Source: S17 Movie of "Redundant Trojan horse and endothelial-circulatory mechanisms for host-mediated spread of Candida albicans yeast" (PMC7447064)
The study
The authors inject the fungus into the yolk sac of living transgenic zebrafish larvae at about 32 h post fertilization, image fungi and host cells, and remove or impair macrophages, neutrophils or blood flow to test what each does in infection.

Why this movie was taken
Most experiments use a yeast-locked strain; this one uses wild-type Caf2-iRFP C. albicans, which can form yeast and filaments (larvae kept at 21 °C between imaging sessions). The larva is Rac2-D57N/Tg(tnfα:GFP), with impaired neutrophil function, and received clodronate liposomes to ablate macrophages. Red: neutrophils; green: tnfα reporter expression; cyan: presumably the far-red fungus (colour not stated). The yolk can show background autofluorescence. Top: red and green only; bottom: the same view with cyan and transmitted light. Confocal time-lapse between 32 and 40 h post infection; printed clock about 1 min to 7 h 10 min, 185 frames, about 2.3 min apart. Scale bar length not stated.

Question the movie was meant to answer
How do the fungus, neutrophils and tnfα reporter signal behave over time in a larva treated this way?

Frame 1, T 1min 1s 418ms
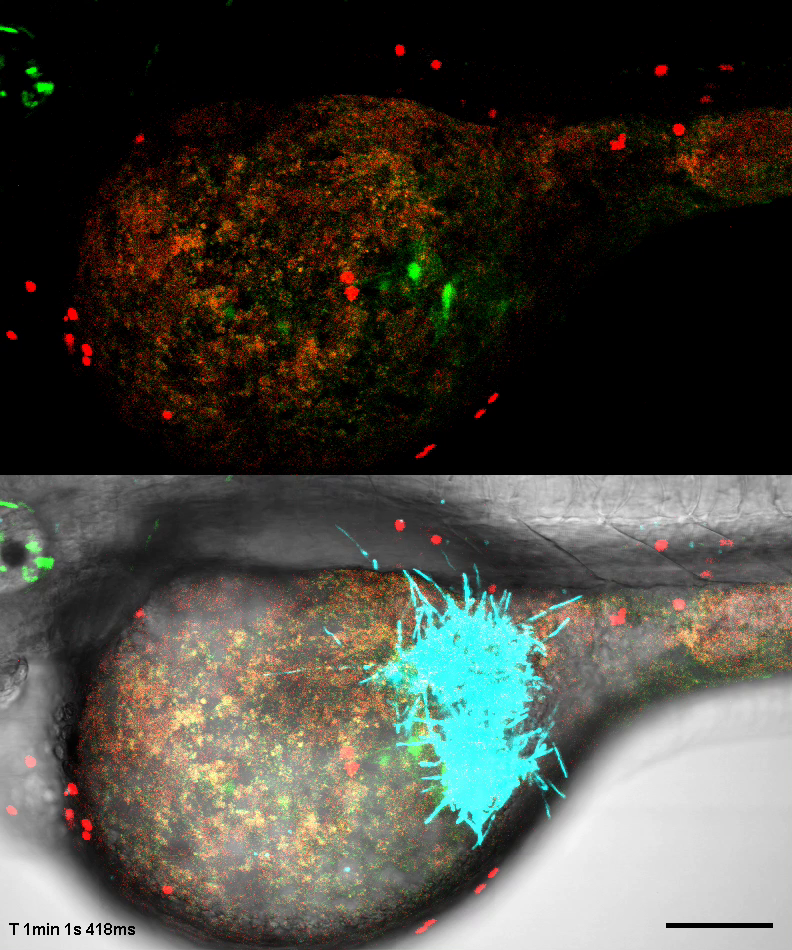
The yolk sac of this zebrafish larva is a lipid- and protein-rich nutrient store enclosed by the yolk syncytial layer and thin epithelium, with blood flowing over its surface. *Candida albicans* injected there can grow as yeast or switch to hyphae, whose tip extension lets it push through tissue. Normally, macrophages engulf the fungus and can switch on tnfα, while neutrophils home to it and attack with oxidants; in another zebrafish *Candida* infection, tnfα was expressed mainly in macrophages [PMC6520444]. Here clodronate should have removed most macrophages, and dominant-negative Rac2 should impair neutrophil migration and oxidative killing, both of which depend on Rac2 [PMC5719257]. The movie thus tests what the fungus and remaining host responses do when both defences are weakened.

By about 32 h post infection, the fungus is already strongly filamentous: a dense mass fills the posterior yolk sac, presumably grown from the injected inoculum, with hyphae radiating from its edge and a few overlying the tissue dorsal to the yolk. Neutrophils are present but scattered along the yolk margin, near the pericardium and in the trunk. Only a few lie near the mass: a pair in the yolk anterior to it, a small one beside the hyphal tips at its dorsal edge, and two elongated ones on the ventral yolk margin below it. None covers the hyphae, which is consistent with poor recruitment. Two bright tnfα-expressing cells sit at the fungal border, with fainter patches nearby, suggesting a local response; they may be surviving macrophages or other host cells. The speckle throughout the yolk, shared by both host channels, is probably autofluorescence.

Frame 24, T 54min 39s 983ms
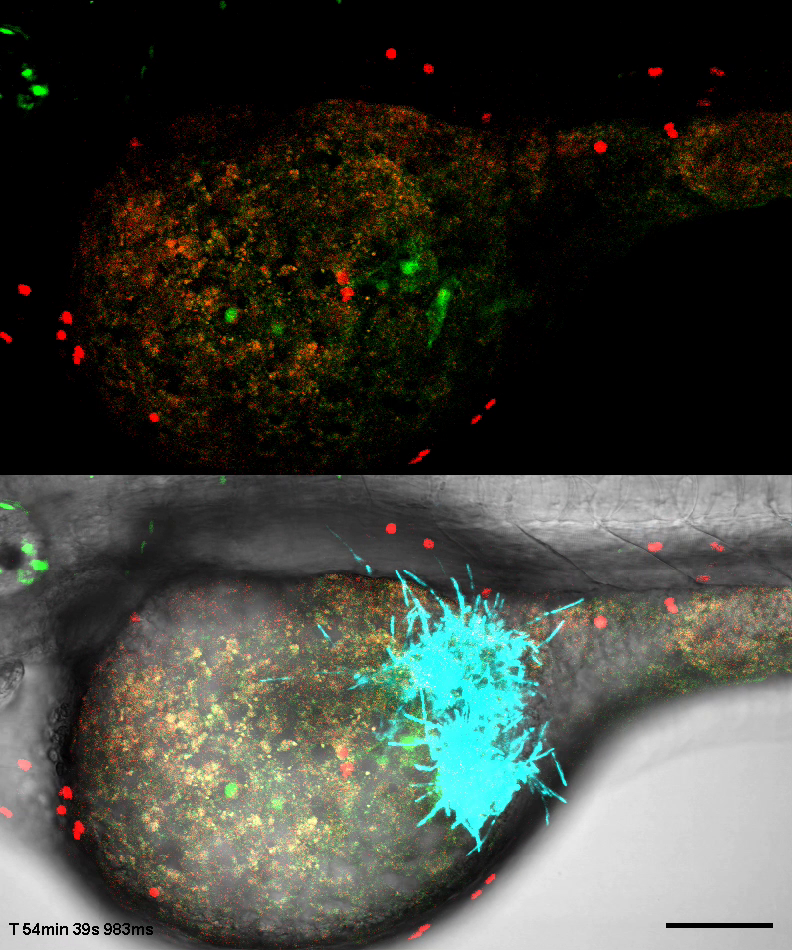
The fungus holds its ground and extends only slightly over this hour, while the host mounts no visible assault on it. Most *Candida* hyphae, including those over the dorsal tissue and the long filament reaching anteriorly into the yolk, keep about the same length. A few short hyphae become visible at the anterior border beside the tnfα-expressing cells, probably through tip growth, though filaments entering the focal planes could look similar. The thinner upper part of the mass may likewise reflect focus or fading signal, so it is not good evidence of killing.

The neutrophil pair in the yolk stays together without closing in, the small neutrophil at the dorsal hyphal tips stays where it was, and those along the yolk margin barely move. Over the start of the yolk extension, a lobed neutrophil signal moves toward the fungus by nearly a fifth of the scale bar in about half an hour, then rounds up and stops well short of the mass. Motility is thus not lost, and one approach begins, but it does not reach the hyphae; impaired Rac2 could explain this.

The tnfα reporter persists in both border cells, though their bright cores dim. Two rounded patches farther anterior brighten, one strongly, probably from GFP accumulating or cells moving into focus; their identity is unclear.

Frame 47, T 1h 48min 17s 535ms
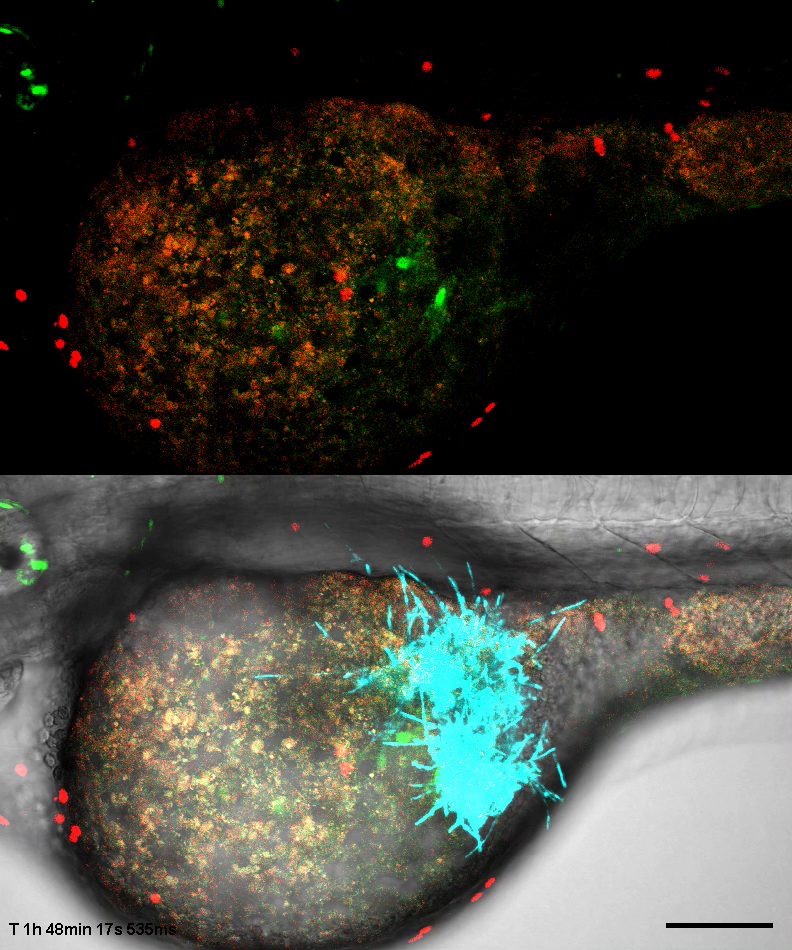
One tnfα-expressing cell anterior to the fungus probably breaks up. It stays round and bright at first, resolves into two smaller bodies at about 1 h 13 min, then fades within roughly 15 minutes. Death with leakage or dilution of GFP fits better than promoter shutdown, because GFP is usually stable for hours, but division or drift out of focus remains possible. The earlier brightening was thus not a lasting spread of the response. The two border cells stay put as their signal concentrates into compact cores, perhaps because they retract processes.

Neutrophils travel along one line in the trunk, above the yolk. One that had rested dorsal to the fungus drifts tailward and leaves at about 1 h 4 min. A similar cell then shows up farther back and comes anteriorly in stops and jumps, rests dorsal to the fungus for about 20 minutes, and jumps headward again, so the signals may be one cell going back and forth. Some jumps approach the length of the scale bar between frames, far more than any neutrophil here crawls, so a vessel with slow or interrupted flow probably carries it. It does not descend to the hyphae, and the pair in the yolk stays parked, so the defect looks more like failed recruitment than complete paralysis.

*Candida* hyphae show no clear net extension. Fainter outlying filaments may reflect focus or bleaching, and no host cell is seen attacking them.

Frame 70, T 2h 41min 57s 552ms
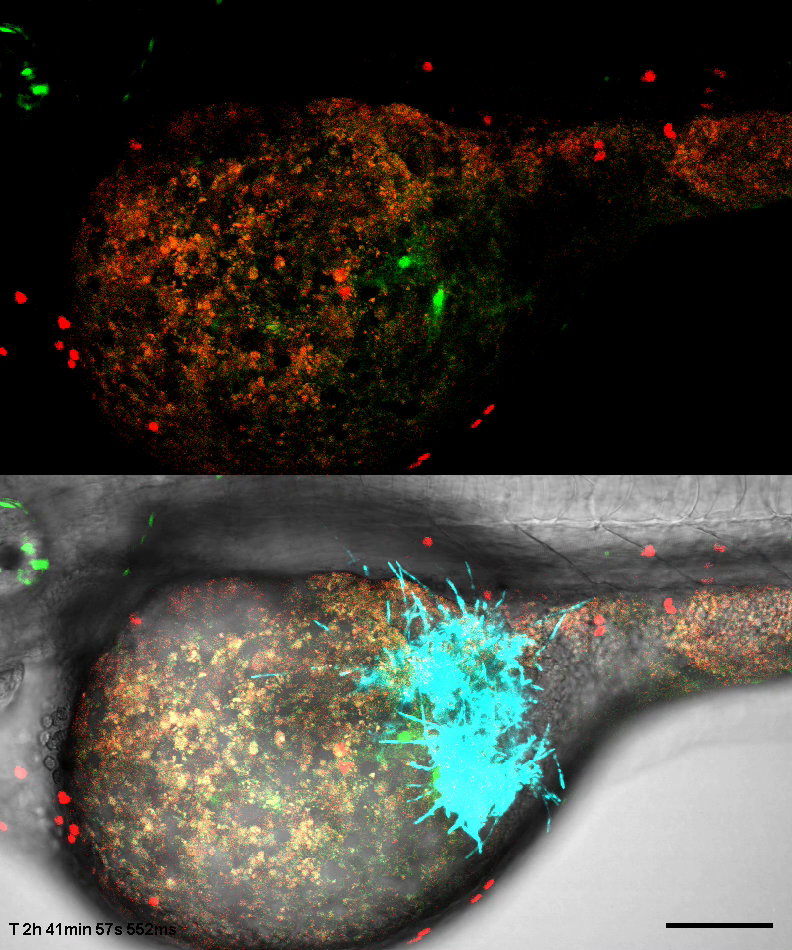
The infection stays at a near standstill: *Candida* keeps its dense hyphal mass without clear net spread, and the host does not close in on it. One short hypha beside the upper tnfα-expressing cell becomes more distinct, so slow tip growth is possible, but a small focus change would look the same. Slow growth would fit the cool holding temperature or limits inside an established mass, though neither is tested here.

Both border cells keep their bright tnfα reporter and their positions. Stable GFP could sustain this signal, so it does not prove ongoing transcription. The cell that faded farther anterior does not recover, which weakens a brief focus drift and fits its loss.

The neutrophil pair in the yolk still does not advance, and the small neutrophil at the dorsal hyphal tips stays there. In the trunk, the dim neutrophil dorsal to the anterior yolk waits for about 15 minutes, then seems to leave tailward: successive frames show a signal stepping back along the same line before it is lost above the fungus at about 2 h 7 min. It passes dorsal to the fungus without stopping, which fits passive carriage in a vessel better than homing.

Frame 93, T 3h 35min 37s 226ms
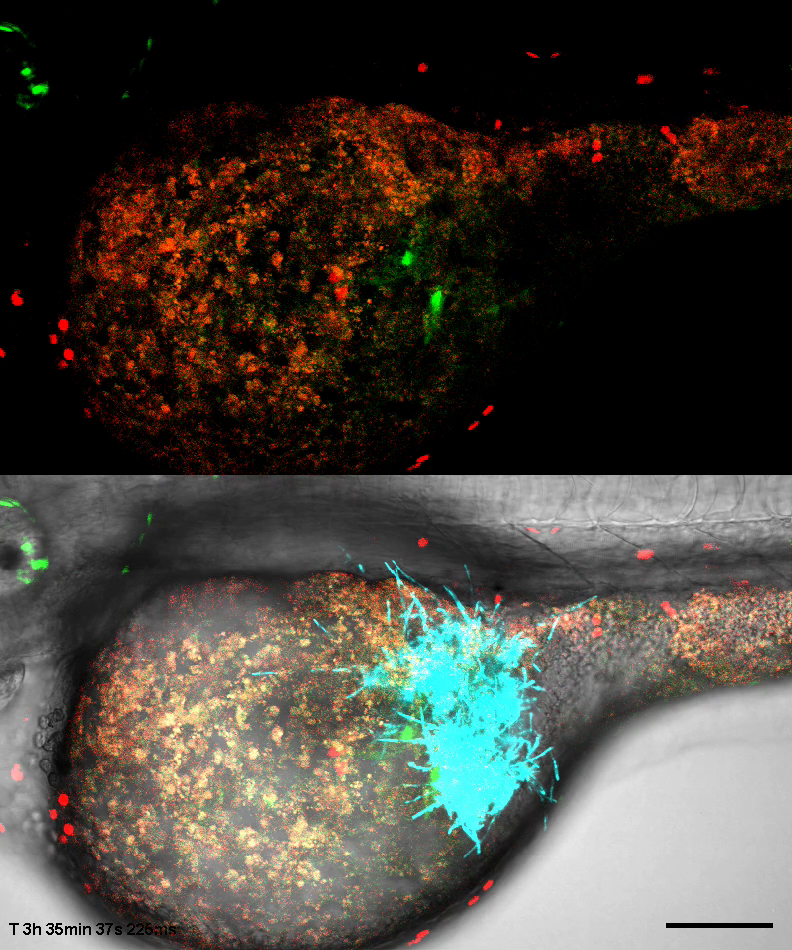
The larva's neutrophils keep moving without building up at the fungus, so the failure still looks like one of recruitment rather than total immobility. A neutrophil over the anterior-ventral yolk wanders only slightly for about 45 minutes and is then no longer visible, while another appears at the nearby yolk margin. The cell at the anterior-dorsal margin stays dim, becomes bright and shifts for about ten minutes, then vanishes between one frame and the next, which fits movement through the imaged depth or capture by flow better than death. Two elongated neutrophils show up just below the notochord only at the end; they may be in a trunk vessel, their shape reflecting flow or confinement. The pair in the yolk and the small neutrophil at the dorsal hyphal tips stay close to where they were, as expected if impaired Rac2 weakens directed migration, though there is no normal larva here for comparison.

Both border cells keep their tnfα reporter and their place; the lower one remains elongated along the fungal edge. *Candida* hyphae show no extension beyond small focus-like changes, and no host cell visibly clears them, so the standoff continues.

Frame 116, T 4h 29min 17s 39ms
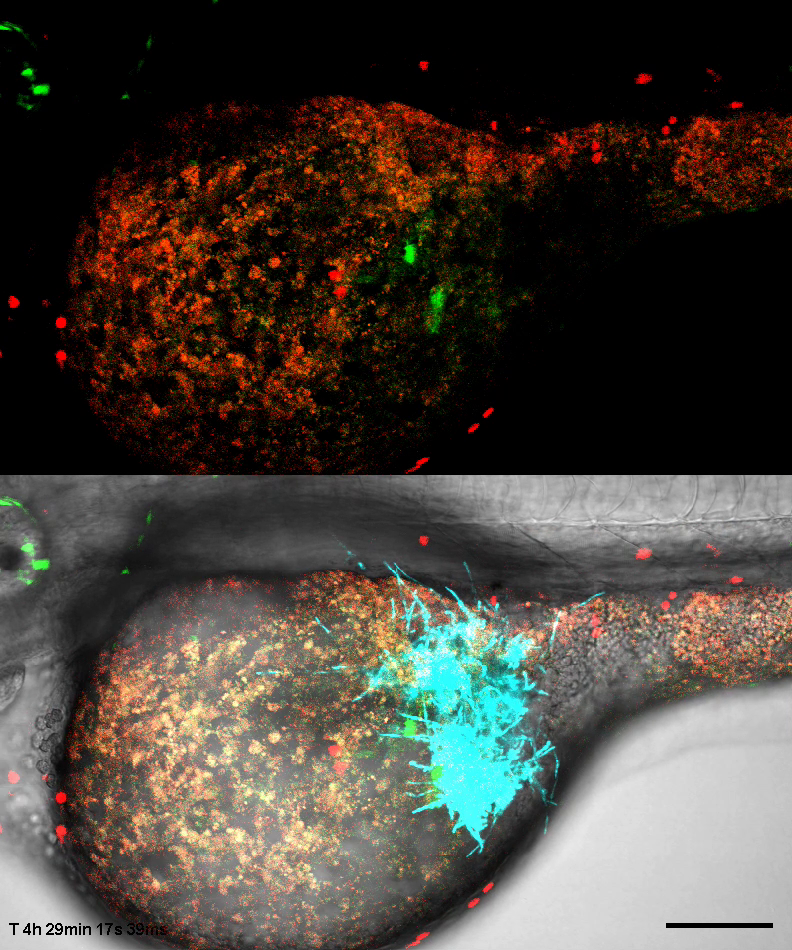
The host's remaining neutrophils make small local moves, but none turns toward the fungus. At the anterior yolk margin, a small neutrophil crawls ventrally to its neighbour within about 30 minutes and stays against it until only one body can be resolved. It probably lies over or under that cell; fusion or engulfment cannot be shown here. Two touching neutrophils above the yolk extension separate. The elongated pair below the notochord is gone within about 10 minutes, its successive positions shifting mostly tailward, which fits passage through a trunk vessel. The pair in the yolk remains parked, and the small neutrophil stays at the dorsal hyphal tips, so short-range motility persists without further recruitment.

Both border cells retain their tnfα reporter. The lower one's bright core becomes dimmer and more diffuse, while the upper one's broadens and begins to shift dorsally; neither signals a spreading response.

*Candida*'s mass does not expand, but one hypha on the dorsal yolk surface now has its tip about a fifth of the scale bar farther toward the yolk extension than at the start, while nearby neutrophils drifted the opposite way. Slow tip growth is possible, although the neighbouring hypha tilts and the yolk surface changes shape. The mass's upper part thins further, losing roughly a sixth of its bright area in this interval. No host cell is attacking it there, so bleaching or focus is likelier than killing.

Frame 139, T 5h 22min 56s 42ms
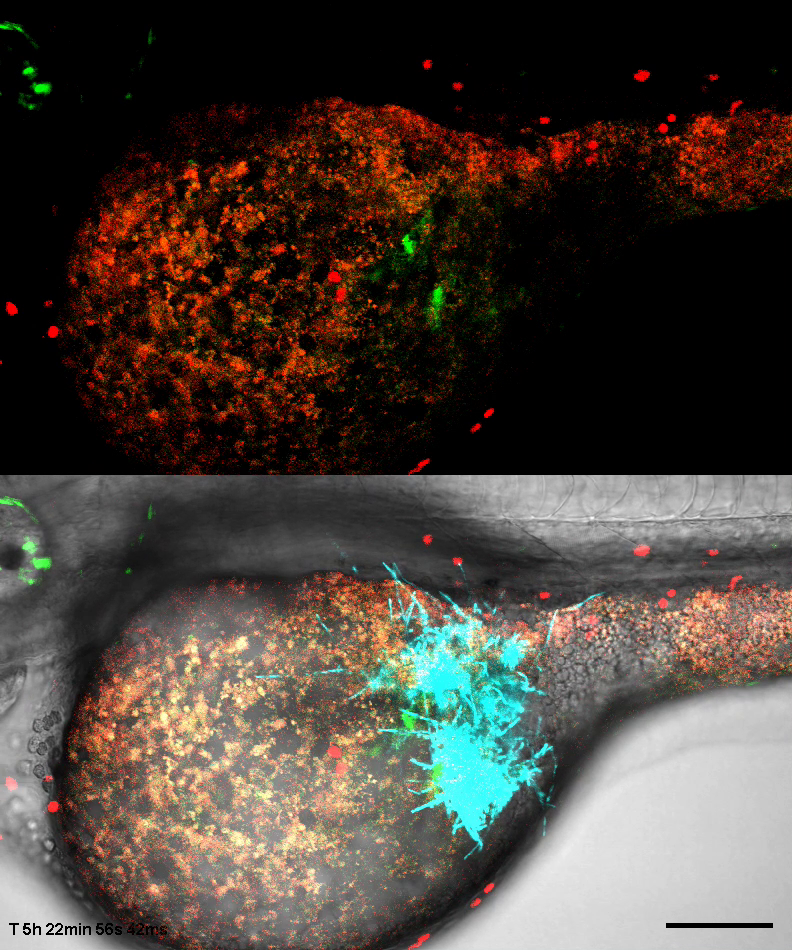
A neutrophil makes apparent contact with *Candida* for the first time in this movie, although neutrophils still do not mass on it. At about 5 h it appears just anterior to the tip of a thin hypha overlying the dorsal tissue, moves onto the tip within about 5 minutes and remains there, its signal overlapping the fungal one. The quick approach and arrest suggest local homing or capture, though overlap in projection cannot be excluded. The small neutrophil long beside the dorsal hyphal tips is gone from one frame to the next at about 4 h 43 min, as a similar one appears nearly half a scale bar closer to the yolk extension. It has probably moved away from those tips, so one contact is gained and another lost.

At the anterior yolk margin, the more ventral of two neutrophils vanishes at about 4 h 50 min, probably leaving the imaged depth or carried off. A third, dimmer one slides ventrally until it lies beside the remaining cell, then returns dorsally within about 10 minutes. The pair in the yolk stays parked.

The lower tnfα-expressing cell's core becomes compact again, while the upper one keeps shifting dorsally among faint streaks, possibly processes. Both remain at the border, and the reporter does not spread.

*Candida* shows no clear extension, and the upper mass thins further. Its long anterior filament becomes distinct again, supporting focus rather than killing or bleaching as the reason it had faded.

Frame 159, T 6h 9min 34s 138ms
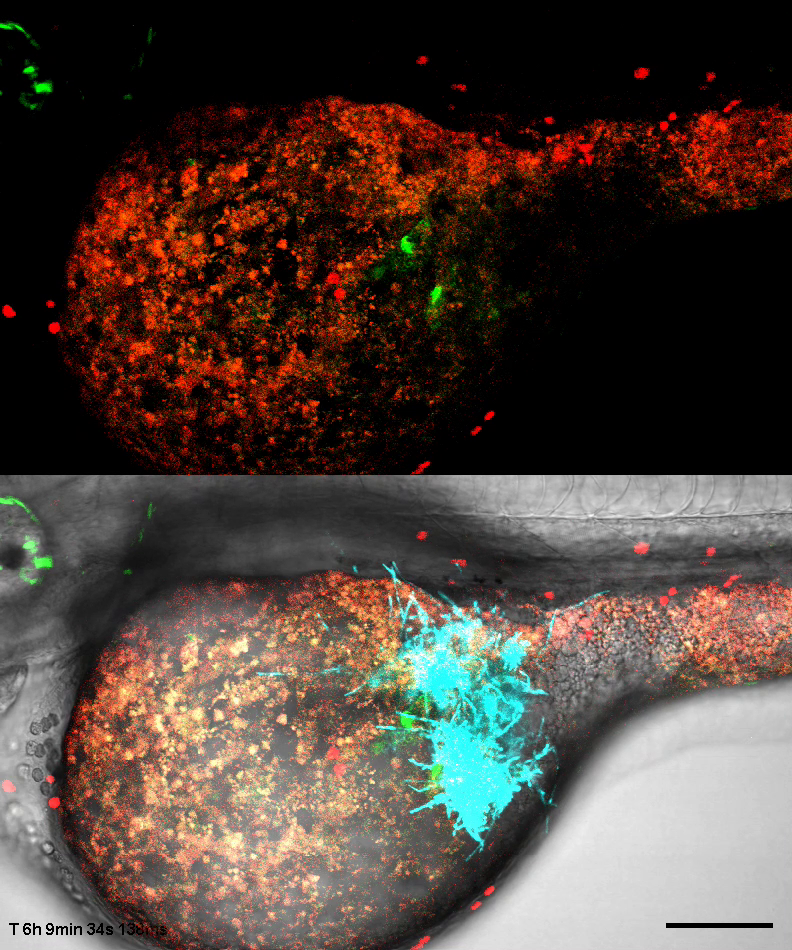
The standoff holds, and the single neutrophil contact does not become a swarm. The neutrophil at the hyphal tip dorsal to the yolk can be followed throughout: it flattens and almost splits at about 5 h 37 min, is compact again about ten minutes later, then elongates across the tip. These repeated shape changes suggest a live cell spreading against the hypha, or one moving partly out of the focal depth, and its persistence argues against transit in blood flow. The tip stays bright, but only a short stretch of the hypha behind it is still visible. That shaft was already fading before the cell arrived, so damage is possible but not shown.

Just posterior to the fungus, over the start of the yolk extension, two neutrophils that had touched and parted earlier draw together again, though the brightening yolk speckle blurs their outlines. Their contact brings neither onto the mass. The pair in the yolk stays parked, so local motility still does not produce accumulation.

Both tnfα-expressing border cells stay put. The lower one's bright core concentrates at its dorsal end above a dim tail, suggesting a shape change rather than a spreading response. *Candida*'s mass keeps its outline, with neither clear extension nor clearance.

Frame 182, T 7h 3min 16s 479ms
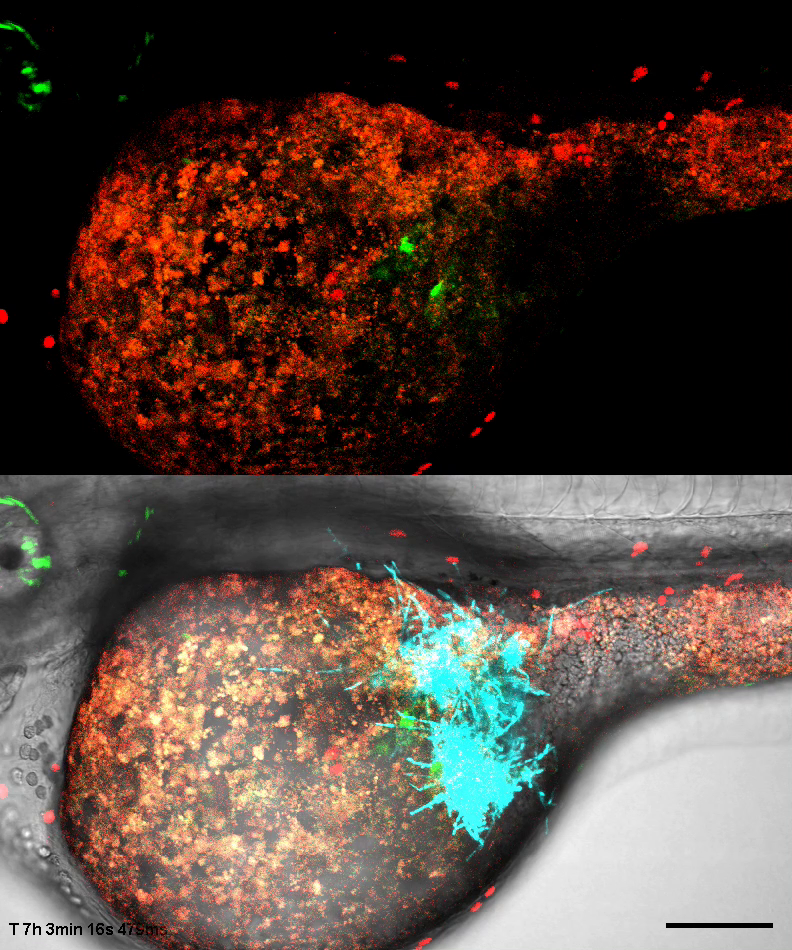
The host and fungus end the recording still at a standoff. The neutrophil at the hyphal tip dorsal to the yolk is compact and undivided again, so spreading or a focus change explains its earlier split better than break-up. It has now stayed on the tip for about two hours without visibly destroying it. A second trunk neutrophil, which sat almost still above the fungus for most of the recording, now slides anteriorly by about a quarter of the scale bar over the hour, flattening as it goes, which looks more like crawling than transport in blood. At the anterior yolk margin, two neutrophils separate along the surface, one briefly elongating, while the pair in the yolk stays parked. Motility persists without accumulation, consistent with impaired Rac2.

Both border cells keep their tnfα reporter, with only small shape changes and no spread.

*Candida*'s main mass keeps its outline. Faint, broken filaments anterior-dorsal to it become more distinct over the dorsal tissue, but they lie where dim ones were already visible, so hyphae coming back into focus are likelier than extending tips. Neither clear invasion nor clearance is shown.

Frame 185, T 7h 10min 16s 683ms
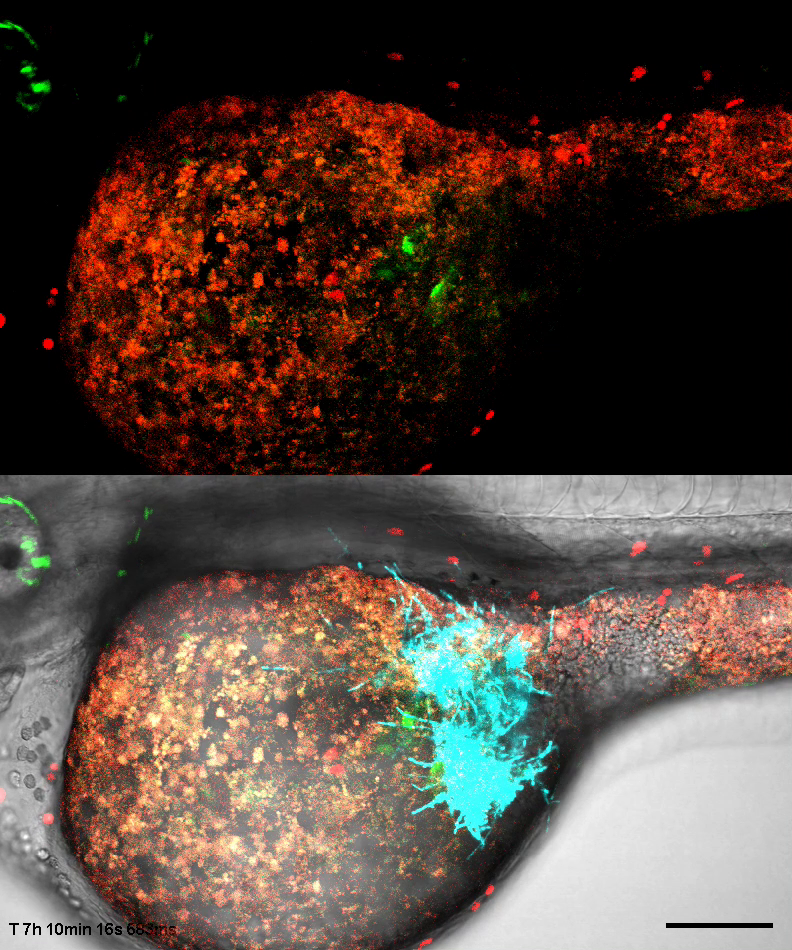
The standoff persists through these last seven minutes, too short a span for slow changes to show. *Candida* keeps the same hyphal outline, and the faint filaments over the dorsal tissue neither lengthen nor fade, so they still can't be identified as new growth. The neutrophil at the dorsal hyphal tip stays put, and the trunk neutrophil ahead of it shifts anteriorly by only a fraction of its length, again fitting slow crawling. One small neutrophil at the anterior yolk margin becomes two-lobed, probably through a shape change. The yolk pair remains parked, and both border cells keep their tnfα reporter in place.

Over the whole recording, surviving neutrophils could move but did not gather on the fungus; only one came to rest on a hyphal tip. The tnfα reporter stayed in two border cells, the upper of which shifted dorsally by about a quarter of the scale bar. In the paper's companion larva of the same Rac2-D57N line given control liposomes (S16 Movie), tnfα-expressing cells multiply around the hyphae and more neutrophils come close, so macrophage loss probably accounts for much of the quiet response here, although one larva of each kind cannot prove it. The fungus, already filamentous, was not cleared, and its main mass did not spread.

